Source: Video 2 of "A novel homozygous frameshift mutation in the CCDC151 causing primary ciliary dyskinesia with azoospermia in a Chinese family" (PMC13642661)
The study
The authors examine a 40-year-old man with long-standing airway disease, recruited from a cohort with suspected inherited bronchiectasis. Sequencing found a homozygous variant, c.986dupT, in CCDC151, a gene involved in motile cilia. They study his nasal epithelial cells by high-speed video, electron microscopy and immunostaining.

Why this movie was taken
It is part of the high-speed video microscopy used to assess ciliary function. Nasal epithelial samples obtained by brush biopsy were filmed on an upright Olympus BX53 microscope with a 40x objective at 500 frames per second and 37 °C. The methods mention filming only the patient's samples, but the file has no caption or label, so it is not certain whether this file shows the patient or a control sample. Single greyscale panel, no fluorescent marker described, 201 frames; if every camera frame was kept, this is about 0.4 s of real time, but this is not stated. No clock or scale bar.

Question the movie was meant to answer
Do the cilia of the nasal epithelial cells move, and if so, how?

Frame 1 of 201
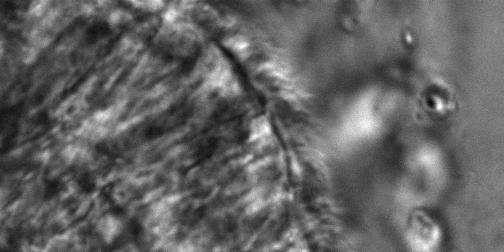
This is a strip of nasal airway epithelium seen from the side, its columnar cells packed in parallel and ending at a dark, continuous apical border. Beyond that border the multiciliated cells carry a dense fringe of cilia reaching into the medium, where rounded bodies, probably shed cells or mucus fragments, lie nearby.

In healthy airway, each cilium bends because dynein motors, powered by ATP, slide neighbouring microtubule doublets past one another. Outer dynein arms supply much of the power and set the beat rate. Coordinated strokes, typically around 10 per second or somewhat faster at 37 °C, push mucus along. CCDC151 (also called ODAD3) helps dock outer arms onto the doublets; in known loss-of-function cases the arms are missing and cilia are largely immotile, though present. The recording asks whether these cilia move. If every camera frame was kept, 0.4 s should capture several normal beats.

At this instant the epithelium retains its apical surface and has built cilia, many slanting the same way along the border. That lean could be a phase of a stroke, a resting posture or bending during sampling; one frame cannot separate beating from stillness, nor tell whether this is patient or control tissue.

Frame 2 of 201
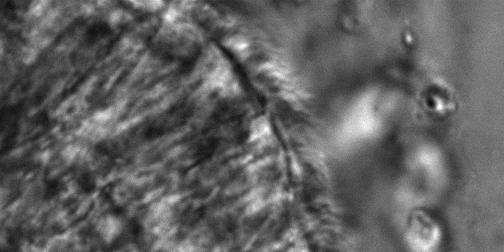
The cilia hold essentially the same posture across this single-frame step: the slanting tufts above the apical border keep their curvature and tip positions, and the columnar cells and rounded bodies in the medium also stay in place. The slight softening of fine texture along the fringe is no larger than image noise or compression, so it is not evidence of bending.

This does not yet show that the cilia are immotile. If every camera frame was kept, only 2 ms has passed, whereas a healthy airway cilium takes roughly 70 to 100 ms per beat. A tip in its fast forward stroke might move just detectably in that time, but a cilium in slow recovery or pausing between strokes would barely shift. The steady lean therefore still fits either a brief phase of a beat or dyneins that are not driving the doublets to slide, and the coming tens of milliseconds should begin to separate them.

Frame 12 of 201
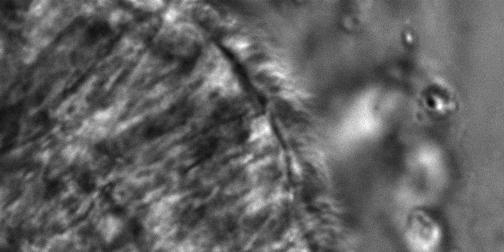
The cilia still produce no visible stroke: over these ten frames, tufts all along the fringe keep the same lean and curvature. Their tips do creep, by no more than about 1% of a cilium's length, while the cell bodies beneath stay fixed, so this is slight movement of the cilia themselves and not a shift of the sample.

If every camera frame was kept, about 20 ms has passed, roughly a fifth to a quarter of a healthy beat and close to the length of one forward stroke. In beating airway epithelium, neighbouring cilia are usually at different phases, so some part of the fringe should have swung by now. Stillness on that scale along the whole visible edge weakens the idea that the lean is a passing beat phase and favours a resting posture, with dyneins probably not producing enough doublet sliding to bend the shafts. The rounded bodies in the medium also hold their places, so no ciliary flow is evident, though they may be stuck or too far away.

A shared pause or very slow beating remains possible, and stillness alone does not identify missing outer arms.

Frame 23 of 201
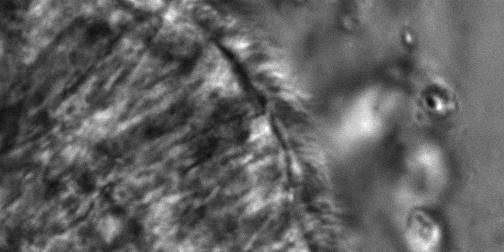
The cilia remain in their resting lean: the tufts beyond the apical border keep their curvature through these eleven frames, with no sweep and no wave passing from one cell's tuft to the next. The tips shift by only about 1% of a cilium's length, each tuft its own way, which is far too little to be part of a stroke. The apical border is steady, so ciliary force is not visibly rocking the epithelium.

If every camera frame was kept, about 44 ms has now passed since the start, roughly half a healthy beat. A normally beating cilium would by now have moved clearly away from its starting posture, whatever its phase. This weakens the explanation of a brief pause between strokes and strengthens that of dyneins failing to bend the shafts. Very slow beating, a longer pause or damage during sampling could still give the same stillness. Loss of outer arms through CCDC151 would fit, but the movie cannot show the arms themselves.

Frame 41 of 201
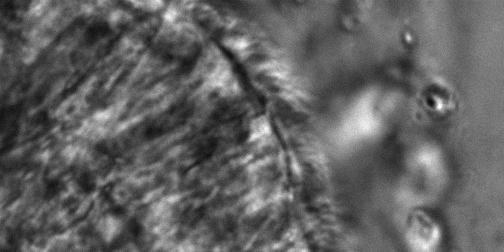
The cilia still do not beat. If every camera frame was kept, about 80 ms has passed since the start, roughly one full healthy cycle. A normal cilium could be back near its starting posture by now, so the time in between matters: the tufts stay in the same curved lean throughout, with no stroke-sized excursion and return. What they do is drift: the slender cilia between two tufts have crept by 2 to 3% of their length since the start, and other parts of the fringe by less, without rhythm.

This makes a normal-rate beat unlikely here and points to axonemes whose dyneins are producing too little doublet sliding to make a stroke. Known outer-arm defects can leave some stiff, low-amplitude movement powered by inner arms. The creep seen here is slow and irregular, so it could equally be shafts nudged by the surrounding fluid or by one another. Beating slower than a few strokes per second, or cilia stunned by brushing or local inflammation, remains possible.

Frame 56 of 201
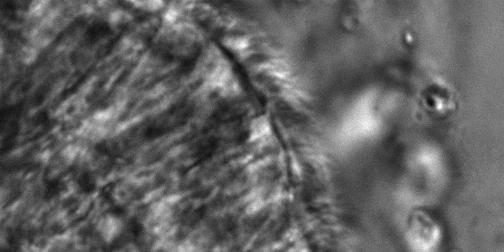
The cilia still hold their resting lean. Tufts on neighbouring cells keep the same curvature at each step through this interval and their tips creep by only about 1% of a cilium's length, so no stroke was made and undone between its two ends.

If every camera frame was kept, about 110 ms has now passed, slightly more than one full beat even at 10 strokes per second. Together with the earlier stillness, this makes normal-rate beating very unlikely for the cilia in focus. The shafts are present and hold a stable curve, so the fault probably lies in generating dynein-driven sliding rather than in building cilia. The rounded bodies in the medium only jitter in place, which fits an absence of local flow but is weak evidence if they are stuck.

Beating at only a few strokes per second, or cilia stunned by sampling, is still not excluded, and the motor defect itself cannot be seen here.

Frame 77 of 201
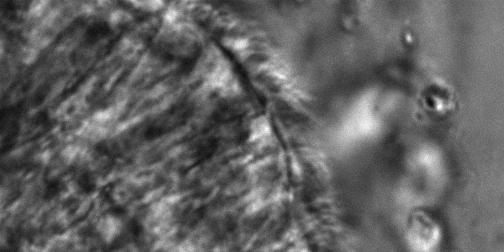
The cilia make their largest quick adjustment so far, but still no stroke. Over about 15 frames in the middle of this interval, the second tuft and a patch near the upper end of the fringe change arrangement together, their strands shifting by a few percent of a cilium's length. The strands do not swing back before the interval ends. The cells beneath do not move, so this is real movement within the fringe, and if every camera frame was kept it took roughly 30 ms.

A weak twitch driven by remaining dyneins could do this, and so could packed shafts slipping past one another or being nudged by fluid; one event cannot separate these. It is far smaller than a beat, and it does not repeat within the interval.

About 150 ms has passed since the start on the same assumption, one and a half to two healthy beats. That also argues against slowed beating: at 6 or 7 strokes per second a full cycle would have fitted, and at 3 per second about half of one. Only very slow, intermittent or very small movement remains plausible. Dyneins that are absent or inactive probably explain this best; tethering by mucus or injury from brushing could also hold the cilia still.

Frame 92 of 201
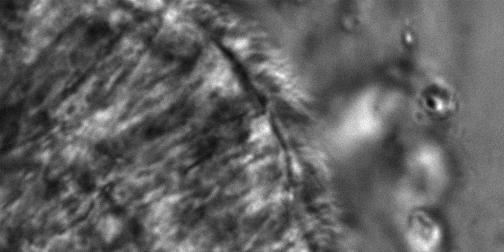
The cilia remain without a visible stroke. The most informative ones are the slender strands that reach past the rest of the fringe, in the gap between two neighbouring tufts. Their tips would travel furthest in any bend, yet they keep the same line and length throughout this interval.

Long, thin shafts like these should also be shaken by fluid pushed from beating neighbours. Their steadiness therefore suggests that nearby cilia, including those slightly out of focus, are not beating strongly either. No mucus strand is seen holding these tips, which mildly weakens tethering as the cause, although clear mucus could escape notice.

If every camera frame was kept, about 180 ms has passed, close to two healthy beats. Too little dynein-driven sliding remains the likeliest explanation, with brushing injury, long pauses and unresolved twitching still open.

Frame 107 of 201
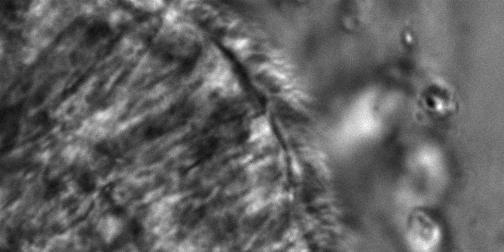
The cilia still make no stroke. The curved tuft beyond the apical border and the tuft on the neighbouring cell keep their lean throughout this interval. The slender cilia between them creep by about 2% of their length, slowly and in one direction, which a beat would not do.

If every camera frame was kept, about 210 ms has passed since the start, so even cilia slowed to about 5 strokes per second would have completed a full cycle. In other work, CCDC151 loss removes the outer arms from human airway cilia [PMC4518893], and in mutant mice the brain's ependymal cilia are largely immotile, with occasional patches moving slowly and stiffly [PMC6737950]. This near-stillness fits that picture, though it cannot assign the cause.

The smallest particle in the medium wavers slightly but has no steady drift. Something that small should wander off if free, so it is probably stuck, which makes it a poor test for ciliary flow. Brushing injury and long pauses remain open.

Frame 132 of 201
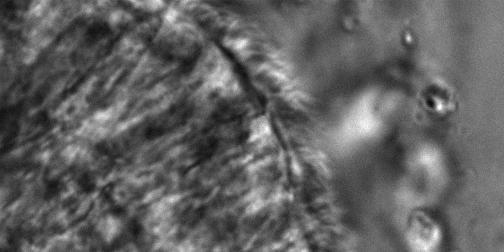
The cilia still do not beat. The tufts on neighbouring cells keep their lean throughout this interval, while the slender cilia in the gap between them shift by about 3% of their length, their largest slow creep so far. The blurred body lying just beyond the fringe keeps its place and outline. It is the nearest object to the ciliary tips, so active strokes could be expected to rock it, although it may lie at a different depth or be anchored.

If every camera frame was kept, about 260 ms has passed, two and a half or more healthy beats and one full cycle even at 4 per second. The creep takes about 50 ms and is not reversed within the interval, so it is either passive or a very weak active bend. What remains possible is very rare beating or very small residual movement. Dyneins producing too little sliding is still the likeliest cause, and it would leave this surface unable to push mucus. The near-stillness cannot separate an inherited loss of outer arms from cilia stopped by brushing or inflammation.

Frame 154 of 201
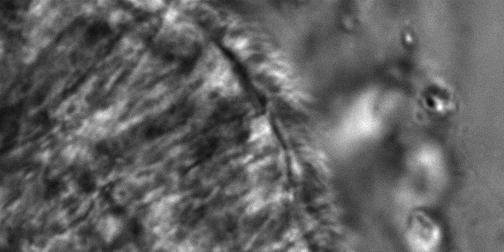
The cilia still make no stroke: the curved tuft and its neighbours along the apical border keep their lean at every step of this interval. The fringe is quieter than before, its tips creeping by only about 1% of a cilium's length.

If every camera frame was kept, about 306 ms has passed since the start, roughly three healthy beats and nearly a full cycle even at 3 per second. The lasting curve is probably the passive shape of the axoneme, set by its own elasticity and by contact with packed neighbours. Dyneins locked in a rigor-like state, as when ATP runs out, could also hold the shafts bent, so a stable curve does not by itself show that the arms are missing. Too little dynein-driven sliding remains the best reading, with damage from sampling and rare beating still open.

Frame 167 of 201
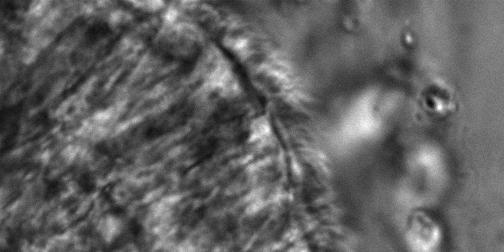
The cilia still make no stroke. The curved tuft just beyond the apical border and the slender tips beside it keep their lean throughout this interval, shifting by less than about 1% of a cilium's length. If every camera frame was kept, about 332 ms has passed since the start, roughly three healthy beats and one full cycle even at 3 per second.

The cells beneath bear on the injury explanation: they stay packed in columns under a continuous apical border, with no visible blebbing or detachment. Gross damage from brushing is therefore a weaker explanation, although cells can lose ATP or ciliary activity while keeping their shape. Too little dynein-driven sliding in otherwise well-built cilia remains the likeliest reading, and in the airway it would leave mucus clearance largely to coughing. Rare beating and very small residual movement remain open, and the missing motor component, if any, cannot be identified here.

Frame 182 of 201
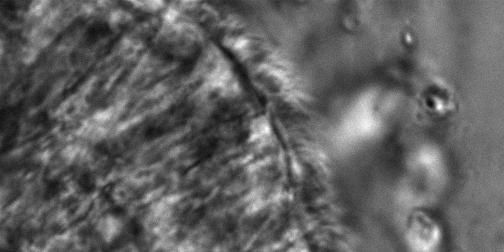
The cilia still make no stroke. The curved tuft and the shorter tufts farther along the apical border keep the same lean at each step, with slow tip creep of 1 to 2% of a cilium's length in places.

If every camera frame was kept, about 362 ms has passed since the start. The conclusion does not depend much on that assumption: if frames had been dropped, the movie would span more time, and beating cilia would appear in different postures from frame to frame. The study's other recording, also unlabelled, shows the whole fringe beating about once every 29 frames. That is about 17 strokes per second at 500 frames per second, a plausible normal rate, so similar cilia would have made a dozen strokes by now.

The closely spaced steps also make fast, stiff, short-stroke beating unlikely. That pattern is known from some DNAH11 patients [PMC7690114], and even a tuft-wide oscillation of about 1% of a cilium's length at normal beat rates should be detectable here; none is seen. Too little dynein-driven sliding along the whole shaft remains the likeliest reading, with rare beating and loss of activity after sampling still open.

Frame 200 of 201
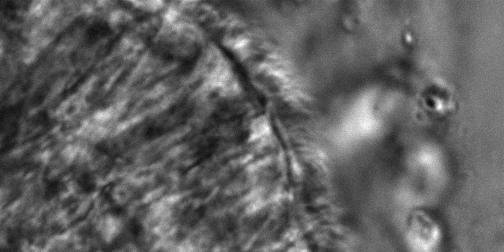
The cilia reach the end of the recording without a visible stroke. The tufts keep their lean and overall curvature along the apical border, and the nearby bodies in the medium stay close to their places. If every camera frame was kept, about 0.4 s has passed, enough for four or more healthy beats.

The fringe is not perfectly rigid. Several tufts creep by about 1% of a cilium's length in this interval, and since the start the slender cilia and the middle of the curved tuft have crept by roughly 5 to 8%. The cells beneath have stayed fixed and neighbouring tufts do not move together, so this is neither refocusing nor a shift of the sample. It has no beat rhythm. Fluid or contact between shafts could move them this way, and so could weak activity of remaining inner arms; either way it makes no effective stroke.

For the cilia in focus, the answer is that they are present but effectively immotile over this period. Too little dynein-driven sliding is the likeliest reason, and a CCDC151 docking defect would fit if this is the patient's sample. Showing that the outer arms are missing needs electron microscopy or immunostaining, and excluding stunning by brushing needs repeat or cultured samples.

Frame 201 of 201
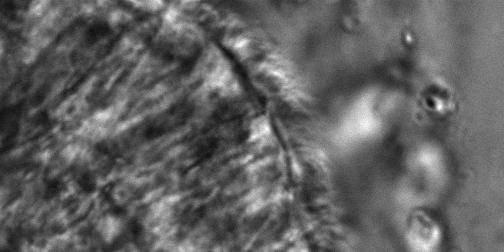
The cilia end the recording in the same resting lean, with no visible stroke in this last step. If every camera frame was kept, it spans only 2 ms, too short to test beating by itself, so the conclusion still rests on what accumulated over the whole movie.

The fine detail of the slender cilia changes slightly, within ordinary frame-to-frame variation, and their tips do not clearly move. A single step like this cannot show or rule out a twitch; the slow creep built up over many frames is the only ciliary movement established here.

These cells have therefore built cilia that do not visibly beat, probably because dyneins produce too little doublet sliding. The movie cannot say whether outer arms are missing, whether sampling stopped the cilia, or whose sample this is.

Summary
In airway epithelium, dyneins use ATP to slide microtubule doublets, bending each cilium so that the fringe sweeps mucus along. Outer arms supply much of the power, and CCDC151 helps dock them.

Here the columnar cells stay packed beneath a continuous apical border, and the multiciliated cells have built a dense ciliary fringe. The cilia hold a curved lean from the first frame to the last. If every camera frame was kept, that lean persists at 80 ms (frame 41), about one healthy beat; at 182 ms (frame 92), about two; at 332 ms (frame 167), three or more; and at 400 ms (frame 201), four or more. No stroke, return or travelling wave is seen. The cilia are not perfectly still: tips and strands creep irregularly by a few percent of a cilium's length, up to about 8% by the end, while the cell bodies stay fixed. The quickest such change, around frames 60 to 75, takes roughly 30 ms. Bodies in the medium jitter slightly but do not stream past. Dyneins probably produce too little sliding to make a stroke.

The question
The movie answers the first half fairly clearly: the resolvable cilia do not beat, so there is no beat pattern or frequency to describe. A tuft-wide oscillation of about 1% of a cilium's length at normal beat rates should have been detectable in the tufts followed, and none was. The study's other recording, also unlabelled, shows a similar fringe beating about once every 29 frames, or about 17 strokes per second at 500 frames per second. That is a plausible rate, which supports the assumed timing without proving it, and shows that this kind of recording captures beating when it occurs.

For the wider question the answer is partial. Smaller twitching of single cilia, beating slower than about 2 per second and long pauses remain possible if the clip lasts 0.4 s. One strip may not represent the sample: even in healthy subjects about a fifth of ciliated edges had areas of abnormal beating, including static cilia [PMC7545929]. The movie cannot reveal the cause, exclude stunning by brushing, or say whether this is the patient's tissue.

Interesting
1. Neighbouring tufts share a lean without beating. Their basal bodies may be aligned by planar polarity without strong flow, or brushing or packing may have combed them. I am confident of the lean, but unsure of its cause. Basal-foot orientation in electron micrographs and cultured cells that were never brushed would test this.

2. The cilia creep slowly and out of step with their neighbours. I am confident that this movement belongs to the fringe, because the cells beneath do not share it. Thermal motion, slow fluid movement, shafts slipping past one another or weak inner-arm activity could each cause it, and my confidence in any one is low. Comparing the creep before and after blocking dyneins, and filming for many seconds, would separate active from passive movement.

3. The lack of beating extends across several neighbouring cells whose columnar layer looks intact. This suggests a shared cause rather than isolated cell injury, with moderate confidence, since cells can lose ATP while keeping their shape. Viability staining, repeat brushing and ATP reactivation of permeabilised cilia would test it.

